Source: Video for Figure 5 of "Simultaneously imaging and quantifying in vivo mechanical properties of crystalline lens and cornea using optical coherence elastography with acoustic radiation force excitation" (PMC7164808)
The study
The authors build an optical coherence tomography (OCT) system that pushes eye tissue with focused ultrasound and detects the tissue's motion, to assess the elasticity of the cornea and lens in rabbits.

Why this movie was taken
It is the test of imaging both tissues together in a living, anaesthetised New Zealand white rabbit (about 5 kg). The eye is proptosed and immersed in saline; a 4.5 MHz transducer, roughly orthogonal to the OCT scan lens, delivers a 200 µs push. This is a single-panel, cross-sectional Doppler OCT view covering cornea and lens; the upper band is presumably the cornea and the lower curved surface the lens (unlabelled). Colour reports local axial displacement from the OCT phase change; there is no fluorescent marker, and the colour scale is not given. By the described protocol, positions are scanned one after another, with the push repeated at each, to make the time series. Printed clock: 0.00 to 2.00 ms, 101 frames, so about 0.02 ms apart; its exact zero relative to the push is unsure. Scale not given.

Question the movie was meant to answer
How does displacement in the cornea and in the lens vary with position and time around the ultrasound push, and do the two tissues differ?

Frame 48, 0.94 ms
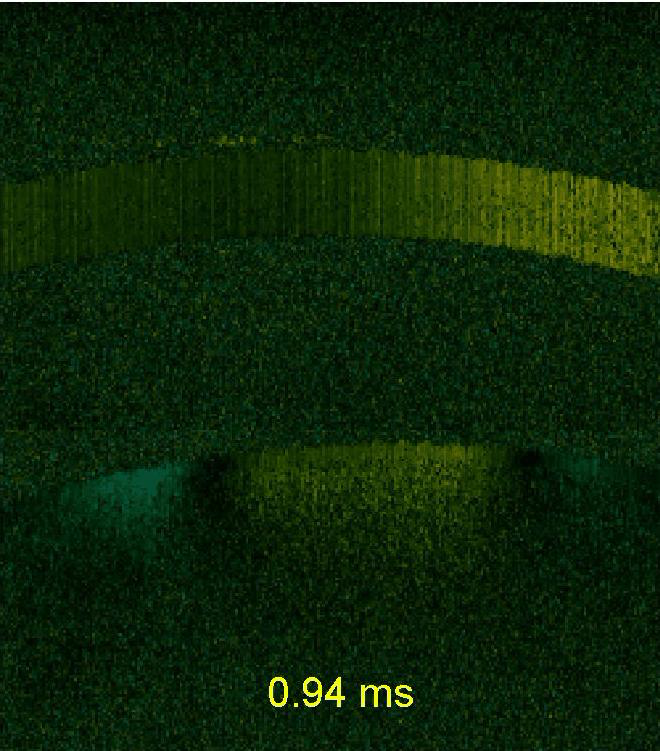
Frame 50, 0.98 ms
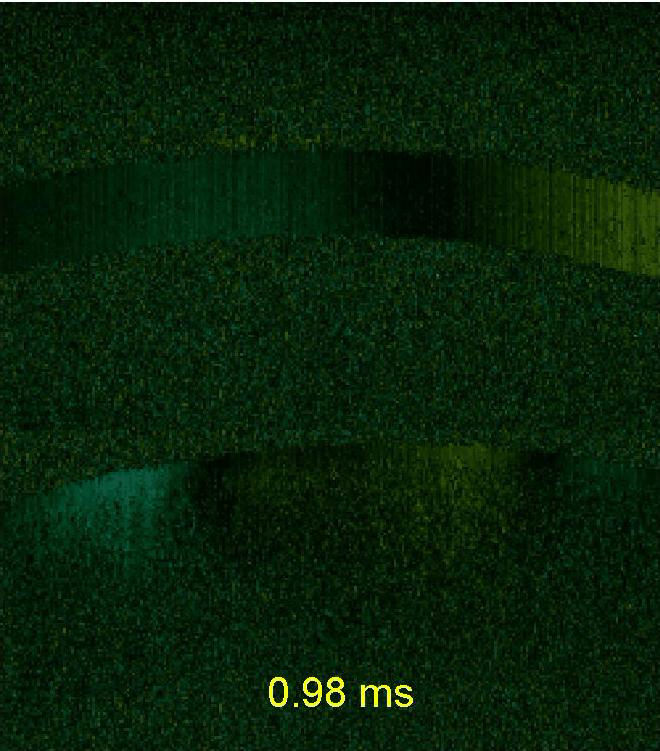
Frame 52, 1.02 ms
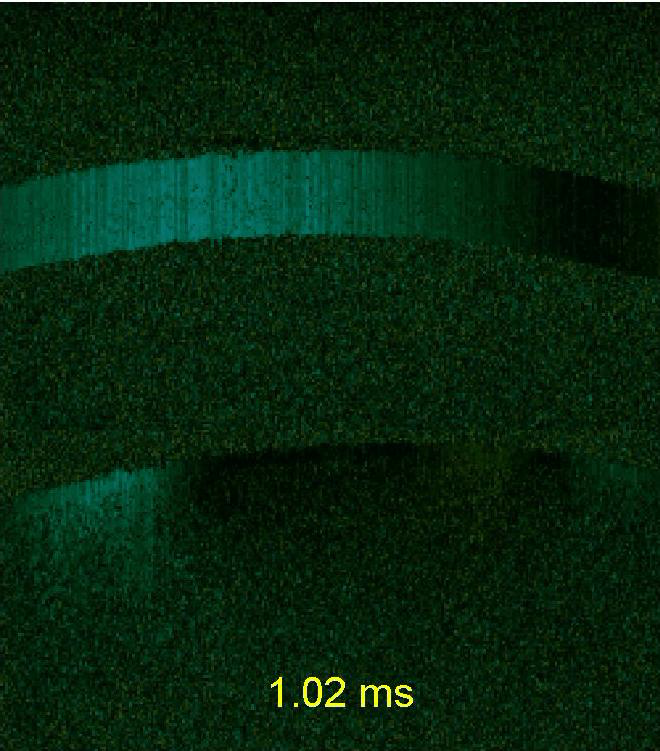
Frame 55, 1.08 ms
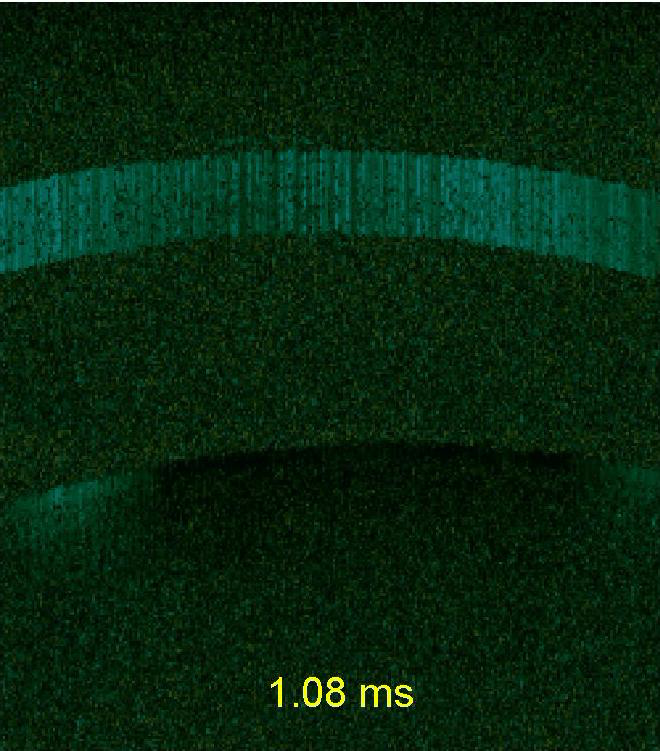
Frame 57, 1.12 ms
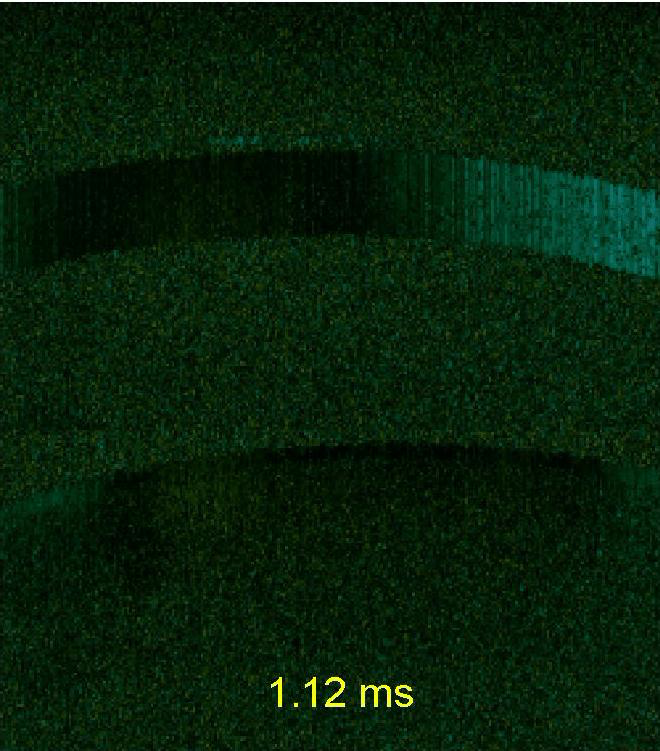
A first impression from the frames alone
Late lens changes repeatedly match the sign of the cornea directly above. Seen: as the leading corneal flank takes the first-plume sign (0.98-1.02 ms), the lens lobe beneath strengthens, its still zone stalls and the wide recoil collapses in place instead of leaving as two clear lobes. When that flank takes the recoil sign (1.12-1.16 ms), a recoil-sign patch appears under it. A faint tint under the far flank near 1.20-1.28 ms also matches its cornea. Against simple sharing, the lens centre stays nearly still under strongly moving cornea at 1.08 ms. Inference: local pressure coupling through the aqueous, or position-dependent optical crosstalk from changes in corneal thickness or slope, may reshape the apparent lens wave. The notes raise shared motion case by case, but the repeated local match has not been tested as one pattern.

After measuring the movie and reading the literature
Late lens motion partly follows the cornea above
In one recording of one living rabbit eye, late motion on the lens flanks after an ultrasound push contains a part that moves in step with the cornea above, but the movie cannot show whether the two tissues are coupled or simply ring at a similar rate.

After the push, the lens sends out a slow wave and the cornea rings almost as a sheet. The first reader noticed that late lens changes take the sign of the cornea above. The deciding tests, moving the cornea alone or removing it, cannot be done here, and only one recording of one eye shows both tissues.

The described events are there. The left lens lobe is weak while its cornea has the recoil sign (0.84-0.88 ms) and strong when the cornea has reversed (1.04 ms). Central recoil falls to near zero between 0.88 and 1.00 ms. Recoil-sign patches appear near 1.16 ms on the left and 1.24 ms on the right. From 1.12 to 1.30 ms, 96% of 1274 responding points agree in sign, but at about half of the points under strong cornea the lens does not respond.

It is not a general rule. Under the strongest corneal motion the flanks agree at only 0-8% of points. Outer-left lens does not respond at 1.12-1.20 ms, and the centre is nearly still at 1.00-1.10 ms. The left lobe's growth is also partly the slow wave arriving.

I fitted each flank with a free outgoing wave plus the overlying cornea. A corneal share of 0.16-0.20 appeared in four of four fits, best at zero lag and better than the mirrored cornea, and equal in clean and noisy pixels. Against this, a late-only fit on the right prefers the cornea shifted eight frames with opposite sign, and the inner lens does not favour zero lag. The cornea is nearly periodic, so a lens ringing at a similar rate could imitate coupling.

An artefact exists beside it. Aqueous, deep lens and even saline above follow the cornea weakly, so faint deep tints should not be read as motion. The left surface patch at 1.16 ms exceeds this: slope 0.33-0.38 against 0.01-0.04 in aqueous. A path-length error should reach every column; the quiet centre argues against it unless the lens's own recoil cancels it.

In the paper's pressure series the cornea changes greatly but the lens pattern little, by eye. Video 8 shows late patches leaving outward, no cornea in view. Fig. 6c has a similar flat-ended recoil. The paper prints both maps (Fig. 5e,f) but its text gives only speeds. A review already warns that upper-layer motion adds to apparent motion below.

Commitment: independent ringing about 0.45, real shared motion about 0.35, artefact about 0.2.

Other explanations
1. Real shared motion (aqueous pressure or whole globe): about 0.35; inferred, mechanism untested. For: 4 of 4 flank fits at zero lag with local better than mirrored, alpha independent of signal quality, right patch later than left as in the cornea. Against: outer left and quiet centre do not follow, the centre needing its own recoil to cancel; 1 of 2 late-only fits prefers the shifted cornea; alpha differs by sign on the right (0.10 vs 0.27); the wave model ignores dispersion; Fig. 7.
2. Leakage of corneal signal or noise bias: about 0.1 for surface patches, likely for faint deep tints. For: the aqueous, expected nearly scatter-free, follows the cornea (r 0.78; slope about 0.2 at 1.00-1.10 ms), as do deep lens (0.28-0.29) and saline far above (0.05). This slope equals the fitted alpha, which counts in its favour. Against: at 1.12-1.20 ms aqueous slope is 0.01-0.04 while left surface lens is 0.33-0.38; alpha does not rise in noisy pixels.
3. Optical path error from corneal displacement or thickness: about 0.1. For: zero lag, similar at two depths. Against: it should reach every column, but quiet centre and outer left are near zero; saline and aqueous have nearly equal index (established knowledge), so rigid corneal motion should add almost nothing. Not modelled.

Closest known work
Nearest: PMC5745712 (opened, passages), a review stating that motion of tissue layers nearer the surface adds to apparent motion below and must be corrected for index mismatch. Same: apparent deep motion that follows an upper layer at once. Different: optical, single tissue surface. Left as new: a measured cornea-matched part (0.16-0.20) on the lens flanks of one immersed living eye, cause unknown.
PMC7164808 (source, opened): prints the same maps; does not state or test the match.
PMC11936197 (opened, passages): fluid-structure model of lens wobble after eye rotation; different drive.
PMC12395863 (opened, passages): ultrasound push on rabbit lens, safety; no cornea-lens comparison in passages read.
PMC10494982 (opened, passages): elastography of several eye parts at once; no coupling in passages read.

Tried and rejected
- Fine-stripe correlation between cornea and lens: nil except 0.11-0.14 (slope 0.03) at 0.80-0.94 ms; shared per-scan jitter is not the cause of the late match.
- Duplicate frames: none.
- Plain regression: zero-lag r 0.42 at 0.96-1.30 ms, mirrored -0.05; confounded by the wave.
- Raw colour difference as a linear measure: rejected, flat near zero and makes the centre look too still.
- Pure V-shaped lens timing: insufficient alone (R2 0.45).
- Inner-lens fit: true and mirrored cornea not distinguished on the left.
- Late-only fit: right flank prefers the shifted, opposite-sign cornea.
- Not run: non-local ringing term, cornea shifted sideways, modelled optical path correction.

